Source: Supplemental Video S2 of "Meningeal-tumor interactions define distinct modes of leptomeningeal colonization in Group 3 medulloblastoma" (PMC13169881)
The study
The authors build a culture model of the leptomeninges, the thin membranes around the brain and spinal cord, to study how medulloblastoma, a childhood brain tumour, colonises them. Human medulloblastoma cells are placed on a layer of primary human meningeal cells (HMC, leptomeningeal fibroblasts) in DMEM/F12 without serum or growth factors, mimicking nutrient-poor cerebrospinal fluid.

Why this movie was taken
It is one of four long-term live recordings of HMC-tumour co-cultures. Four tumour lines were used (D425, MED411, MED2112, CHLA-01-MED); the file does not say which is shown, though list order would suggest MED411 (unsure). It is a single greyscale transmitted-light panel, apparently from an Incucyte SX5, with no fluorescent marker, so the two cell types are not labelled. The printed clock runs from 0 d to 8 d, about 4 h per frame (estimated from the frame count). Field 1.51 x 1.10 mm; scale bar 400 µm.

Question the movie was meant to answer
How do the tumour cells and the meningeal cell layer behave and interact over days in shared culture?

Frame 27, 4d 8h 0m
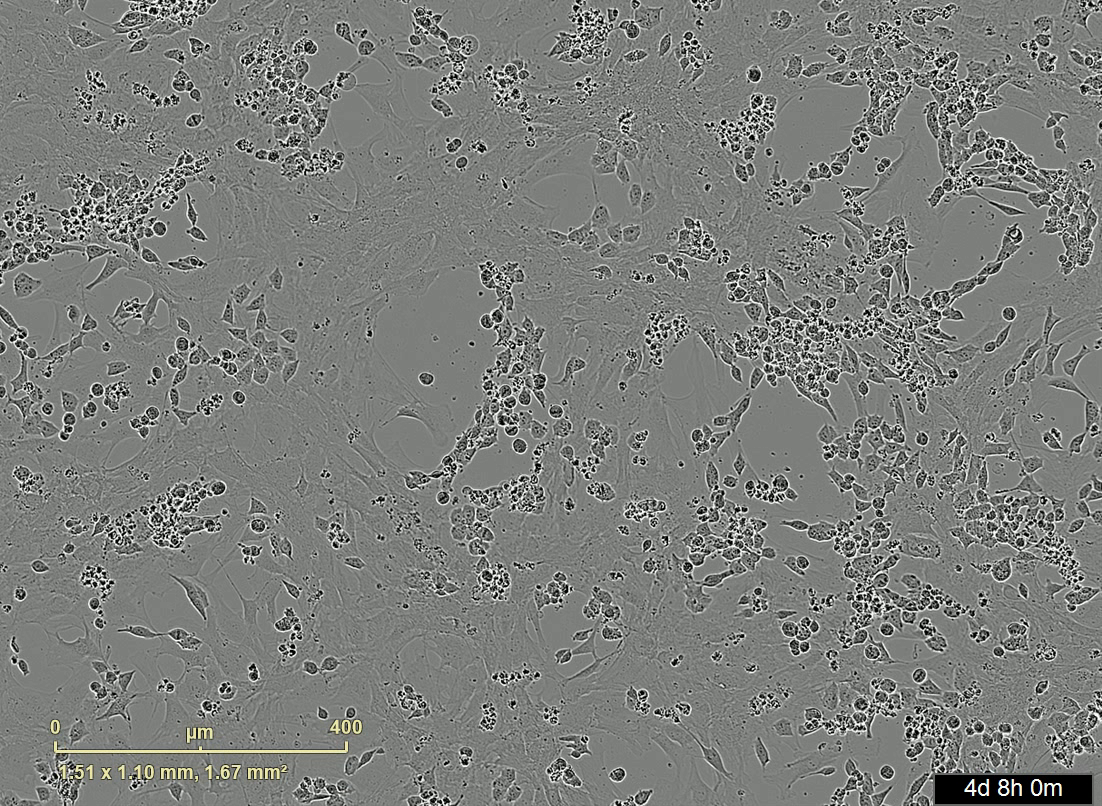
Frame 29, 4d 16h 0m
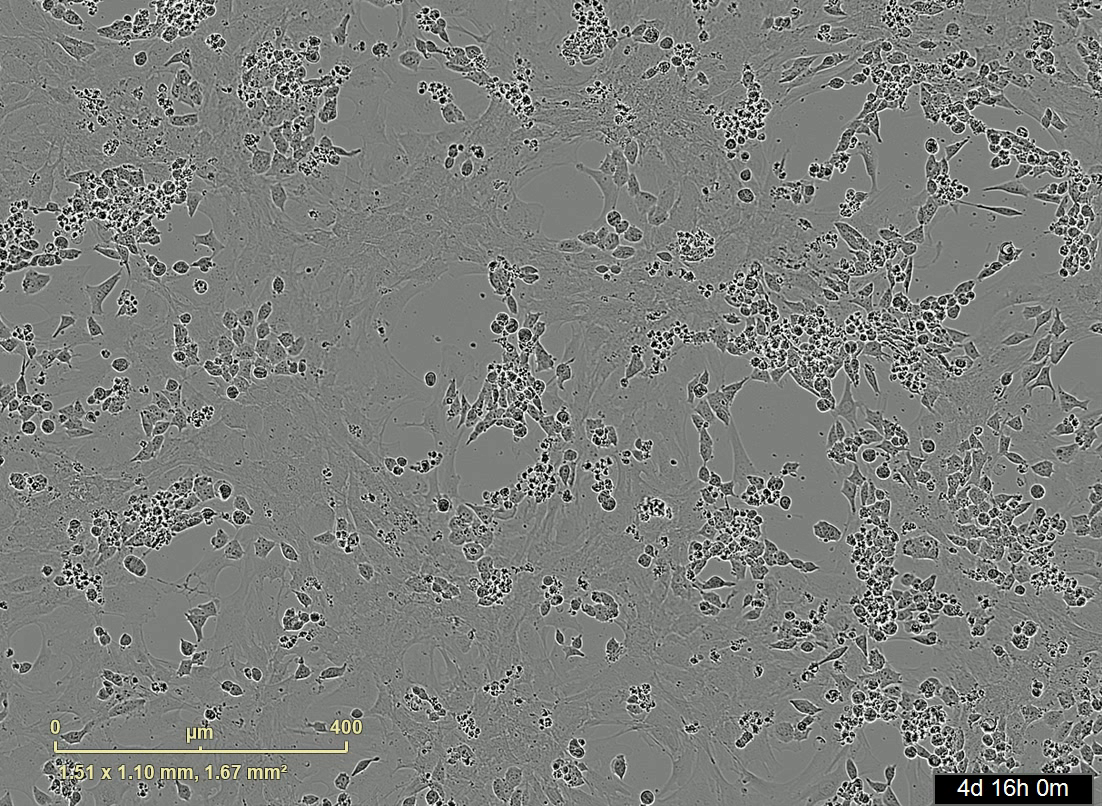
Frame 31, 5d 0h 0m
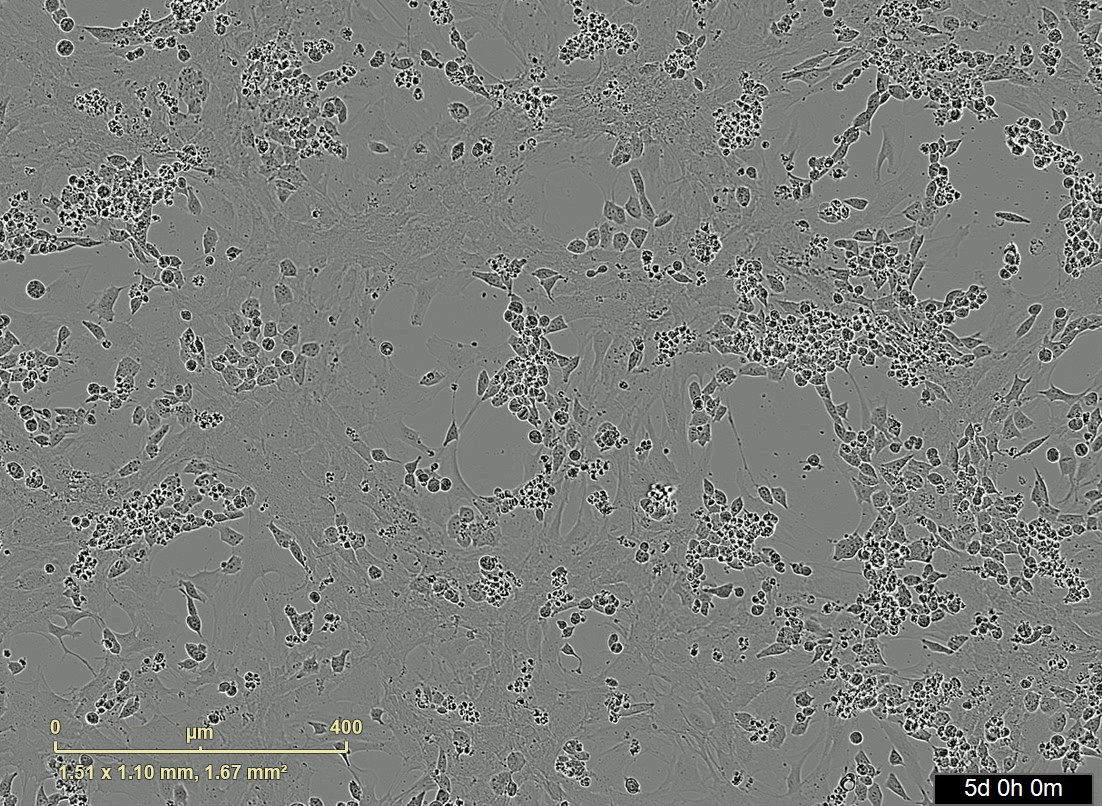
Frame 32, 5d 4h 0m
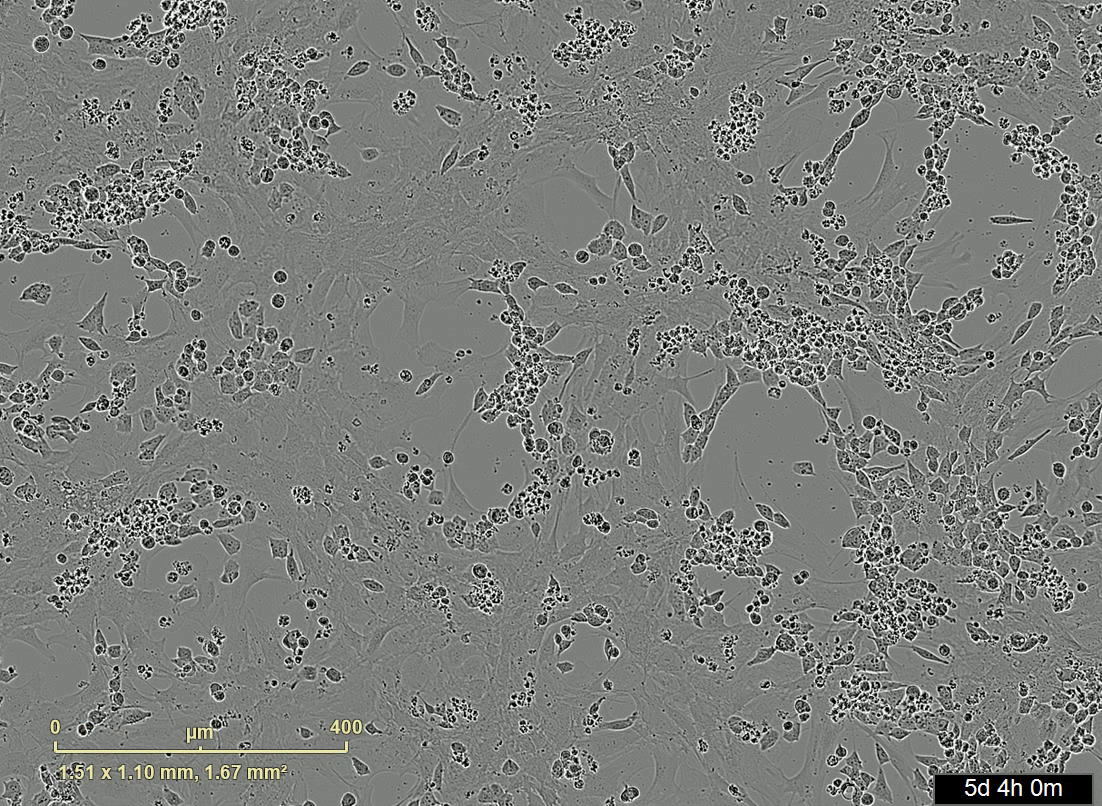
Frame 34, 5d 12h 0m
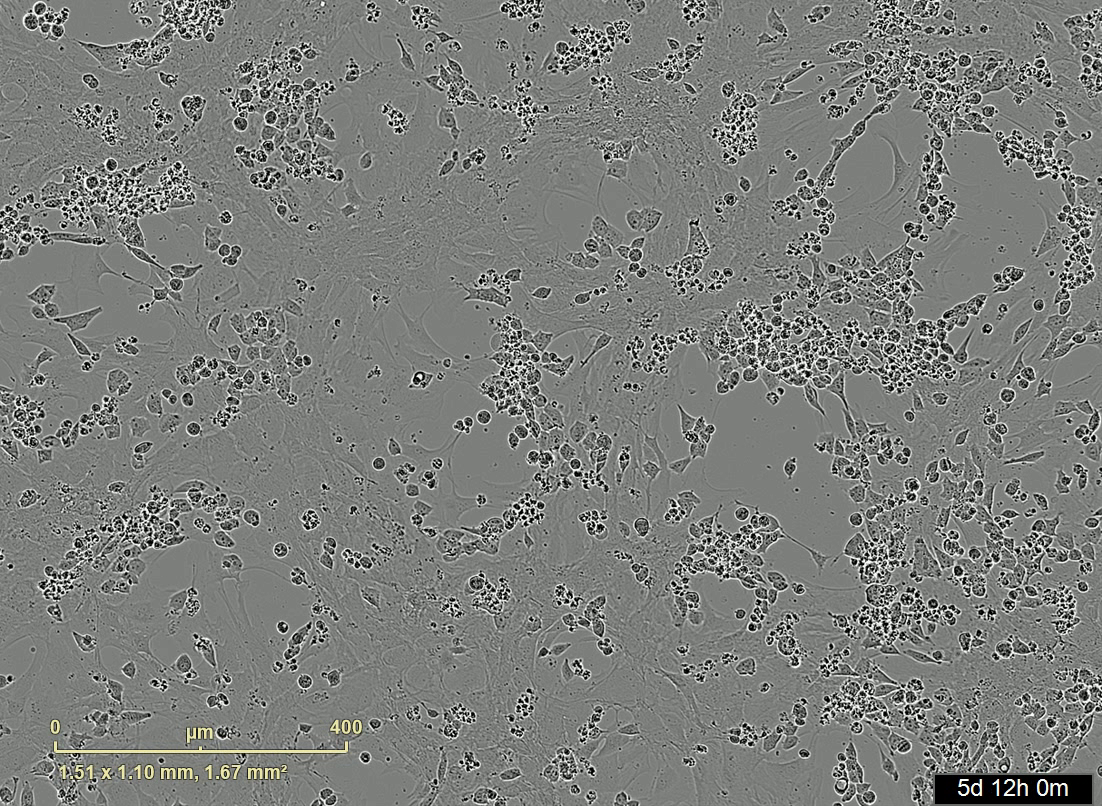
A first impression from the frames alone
The fibroblast layer opens round, smooth-rimmed voids late, and tumour cells end up lining the rims. Seen: the area clear of compact cells below the island roughly triples from 4d 8h to 8d 0h, and its margin becomes smooth and arched. The void was already widening between 4d 16h and 5d 0h, while tumour files still joined the island to the patch below, and it stayed open after both files were lost at 5d 20h. Fibroblast lamellae on the lower rim repeatedly narrow and re-spread. Known: contractile cell sheets can retract into rounded holes bordered by tense edges. Inference: the layer is coming off the substrate by contraction, perhaps loaded by adherent tumour masses, rather than being eaten away. If tumour load promotes these holes, that would be a mechanical way for tumour to remodel leptomeninges. The file has no fibroblast-only control, and only one sister culture opens comparable late gaps.

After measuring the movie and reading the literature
Meningeal cell layer reopens late with bare holes
In this culture the layer of human meningeal cells closes its early gaps and then opens large, almost cell-free holes again from about day 4, with the biggest one bordered by curved fibroblast bundles and medulloblastoma cells.

Two things come first: the mechanism cannot be tested with these unlabelled movies, and the one movement test available went against the first reader's contracting sheet.

The voids are real. A texture measure that separates bare substrate from thin lamellae gives 21% bare area at the start, about 1% at day 3 and 8.3% at day 8. The layer therefore closes and then re-opens. The central void grows 3.5- to 5.6-fold from 4d 8h. Five late voids exceed 8,000 um2 in this movie and two in S1; S3 and S4 have none at the end. Late re-opening is thus seen in 2 of 4 movies, one field each. The voids do not fall on the gaps present at time zero.

The rest of the description comes mainly from the largest void. Fibres run along the rim in 3 of 7 voids, and tumour is enriched at the rim in 1 of 7. In that one the tumour was there by day 2, so cells did not gather afterwards. Interiors stay nearly free of tumour.

How do they open? Around the central void, stretched fibroblasts thin and release. From frame 34, area about to become bare was mostly fibroblast-textured, seldom tumour; in some earlier windows up to nearly half was tumour. Tracking detected an artificial 4 um outward shift but found only 0.55+/-0.46 um per 4 h in the real images, although the rim advances about 5 um. Withdrawal of individual edge cells fits better than a sheet pulling back under load. A tumour signal or starvation could trigger it: fibroblasts alone gap in artificial CSF. In S4 a void outlasted detachment of its tumour border by about a day, which gives no support to loading but is inconclusive.

The paper already has the result in outline. Fig 4F plots gaps of about 20% for fibroblasts alone, about 68% with D425 and MED411 and about 30% with the other two lines. Supplementary Fig 3 pictures rounded voids with D425 and MED411 and an intact fibroblast-only layer. If the movies follow list order, S1 and S2 are those lines. The authors explain the gaps as tumour displacing fibroblasts and spreading on the substrate.

Tumour-triggered fibroblast retraction is known in colon cancer, and contractile holes in smooth muscle sheets. What is left is small: a close-then-reopen time course and voids that tumour leaves empty, which the paper's wording does not describe. Labelled fibroblasts and myosin inhibition would be needed to say why.

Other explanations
1. Coherent contractile sheet under tension or tumour load (the first reader's): about 12%. For: arched central rim. Against: no outward flow although the test can detect it; tangential in 3 of 7; tumour-enriched rim in 1 of 7; the S4 void outlasted loss of its tumour sheet by about 28 h.
2. Tumour-secreted signal makes fibroblasts retract, as in PMC5390003: about 30%, compatible with the best reading. For: depends on tumour line. Against: holes are largely tumour-free and take days, not 6 h beneath a spheroid.
3. Starvation by nutrient exhaustion: about 25%, also compatible. For: HMC alone in aCSF+glucose show similar gaps. Against: S4 has the most tumour (0.65 in its box) and no late void, but is another line.
4. Tumour displaces fibroblasts and spreads on the substrate (paper): about 20% for these voids. For: newly bare area was 0.35-0.46 tumour in some windows. Against: interiors stay almost tumour-free. Untestable beneath the islands.
5. Re-opening of original weak spots: <10%; overlap with frame-1 gaps is not above chance in 2 of 2 movies.
6. Drift or focus artefact: <2%.

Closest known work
PMC13169881 (source, opened): pictures these voids (Supp Fig 3) and plots the gap with a control (Fig 4F), explained as displacement. Left as new: time course and nearly tumour-free interiors, in 2 movies.
PMC5390003 (opened, passages): nearest for mechanism. Colon cancer spheroids make CAF/lung fibroblast layers retract through RHO/ROCK/MLC2, leaving cell-free areas beneath the spheroid in 6 h. Same: tumour-triggered fibroblast retraction. Differs: beneath, hours, colon cancer, and mechanism tested there but not here.
PMC10008632 (opened, passages): contractile forces open holes in smooth muscle sheets; blebbistatin reduces detached area. Differs: no tumour, dense multilayer, and tissue flow measured there, while I found none.
PMC12110144, PMC10618488: abstracts only; mesothelial clearance, CAF compression.

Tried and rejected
Coherent outward flow: not found, with a positive control recovering about 2.6 of 4 um; later frames 39-48 gave a weak +0.67+/-0.36. General tumour enrichment at rims: 1 of 7 voids. General tangential rims: 3 of 7. Original weak spots: not above chance. Unloading test in S4: inconclusive. Solidity as roundness: spoiled by floating cells. First segmentation run gave no output, rerun as a check. My first draft's claim that tumour was already at the rims holds for 2 of 7 voids and was narrowed.

